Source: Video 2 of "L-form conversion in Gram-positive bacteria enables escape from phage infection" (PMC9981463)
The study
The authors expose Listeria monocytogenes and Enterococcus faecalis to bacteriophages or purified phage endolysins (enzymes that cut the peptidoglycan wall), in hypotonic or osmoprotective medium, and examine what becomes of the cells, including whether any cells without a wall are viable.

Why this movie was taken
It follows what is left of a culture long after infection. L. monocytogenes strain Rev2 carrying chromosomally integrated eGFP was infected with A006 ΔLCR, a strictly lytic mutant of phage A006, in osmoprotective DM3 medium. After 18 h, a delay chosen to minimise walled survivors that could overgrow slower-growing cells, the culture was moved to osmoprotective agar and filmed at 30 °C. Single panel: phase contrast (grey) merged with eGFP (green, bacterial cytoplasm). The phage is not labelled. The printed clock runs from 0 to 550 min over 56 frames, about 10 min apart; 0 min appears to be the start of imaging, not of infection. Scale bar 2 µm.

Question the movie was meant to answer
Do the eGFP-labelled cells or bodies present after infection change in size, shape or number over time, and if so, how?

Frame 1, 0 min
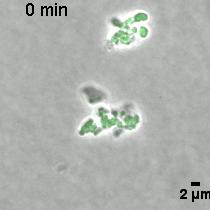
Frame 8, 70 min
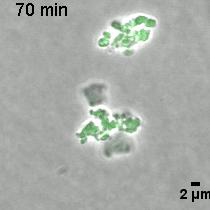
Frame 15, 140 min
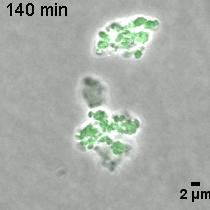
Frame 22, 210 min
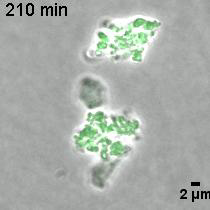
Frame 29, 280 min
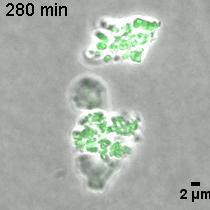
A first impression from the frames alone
An eGFP-rich body may form inside the dim compartment rather than enter from outside. At 110 min the dim compartment holds a diffuse eGFP patch. By 120 min a compact eGFP body of about 2 µm lies in that place, and by 140 min it is larger and lobed while the dim material withdraws from around it. The notes favoured inflow from a neighbour. An alternative inference is in-situ formation: cytoplasm gathered into an internal daughter, or an internal vesicle that the parent membrane then peeled away from. Formation of viable descendants inside large Listeria L-forms has been proposed in other work. The diffuse patch just before, and the retreat of the surrounding compartment just after, fit this order. A body rising into focus from under the clump would give much the same picture.

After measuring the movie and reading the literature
New green blob: likelier from neighbour than inside
In one event, a green blob that seems to form inside a dim wall-less Listeria compartment already touches a green neighbour in the first frame it is seen, so it was more likely pushed in from that neighbour, or rose into focus, than made inside the compartment.

After phage attack in osmoprotective medium, Listeria that have lost their wall grow as irregular L-forms. The first reader saw a bright green body turn up inside a dim compartment and proposed that it was made there. What the movie lacks comes first: no z-stack, membrane dye, DNA stain or fast frames, so enclosure, height and an open channel are untested. There is one event.

The body is real. Between 110 and 120 min a phase-dark, eGFP-positive body appears within the dim outline and grows from about 3.3 to 5.1 µm2 by 140 min. No splice, drift or general refocus explains it.

The proposed precursor is not one. The faint patch was there at 40 min and rose slowly, and block-stored colour cannot outline it.

What changes at 120 min is the neighbour. A green arch with a curled tip at 90-110 min has straightened and meets the new body. The bright gap between them falls from 184 to 149, while the gap between body and left dim material opens from 152 to 176. Closing that far is rare: 6 of 2413 pairs, in 3 of 54 frame steps, one being this pair and one being the step at 470-480 min when a lobe visibly grows from the upper clump.

The green budget also goes against gathering in place. In 4 of 4 box choices the compartment held less green at 110 min than the body alone holds at 130 min. Green outside the body does dip at 120 min, clearly in two boxes, but by only about a fifth of the body's gain.

Three measurements go against my reading. The arch does not dim. Two of four new bodies, the arch itself at 70 min and a second body at 190 min, appear with no phase link to a neighbour, so bodies here can also emerge from another height. Whole-frame green rises 15% over the same 20 min.

I therefore put extrusion or inflow from the neighbour at about 65%, a body coming into focus at 25%, in-situ formation at 7% and artefact at 3%.

The paper uses this movie to show irregular L-form division; its stills skip 110-140 min and leave the body unmarked at 180 min. Tube-linked external vesicles and viable internal vesicles are both published for Listeria. Only one other movie opened, E. faecalis without label, shows late growth, by outward chains. This is ordinary L-form growth seen at coarse time steps, and of low interest.

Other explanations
1. A body already above or below came into local focus: about 25% (raised). For: dark texture was there at f12 (48 px); the box was faintly green from f5; the arch at f8 and second body at f20 appear abruptly with no link to a neighbour, as a change of height would give. Against: the clumps keep focus, the arch tip changes shape in the same step, and area and green keep growing for several frames. Not excluded without z.
2. In-situ formation (gathered cytoplasm, or an internal vesicle then uncovered): about 7%. For: position inside the dim outline, later retreat of dim material, and green outside the body box does fall from f12 to f13 in 3 of 4 boxes, clearly in two (1786 to 1186; 1664 to 1064). Against: that loss of at most about 600 is about a fifth of the body's gain of 2870; by f14 the rest is higher than before in 4 of 4 boxes; and the body touches the neighbour when first seen.
3. Display or compression artefact: about 3%. It limits the f12 patch, but the body is sharp in phase.
The later retreat of dim material fits pushing aside as well as peeling away (inference).

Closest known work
Nearest: PMC5123018 (opened, passages). Listeria L-forms make external vesicles linked to the mother by membrane tubes, with cytoplasmic transfer shown by photobleaching, and internal vesicles in which secondary vesicles receive mother cytoplasm and are viable. Same: Listeria L-forms with labelled cytoplasm, both candidate routes. Differs: not phage-induced; has the confocal, membrane dye and manipulation missing here. Left as new: nothing beyond one unresolved example in a phage-induced culture.
PMC3368840 (opened, passages): GFP-bearing vesicles inside Listeria L-forms, released when the mother collapses; the reader's mechanism. Differs: enclosure shown there, not here.
PMC4244569 (abstract only, not opened): blebbing and tubulation in L-forms.
PMC9981463 (source, opened).

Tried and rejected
Drift, splice and global refocus rejected. Green budget: rejects simple condensation, but overlay linearity is unknown and whole-frame green rises too. Donor loss from the arch: not seen, against my reading. My earlier idea that the f8 arch and f20 body repeat the same inflow: withdrawn, because neither closes a gap to a neighbour. Random-pair null of 0 of 310 replaced by the exhaustive 6 of 2413. In a check the two f19-20 rows (arch, main body) give identical values because that saddle leads into the joined arch-body outline, so they count once. Halo profiles: only the direction of the arch lost its halo (197-210 before, 149 after). The f4-5 darkening control failed, its search box missing the body. Late greening of the right grey lobe is confounded by a general rise.

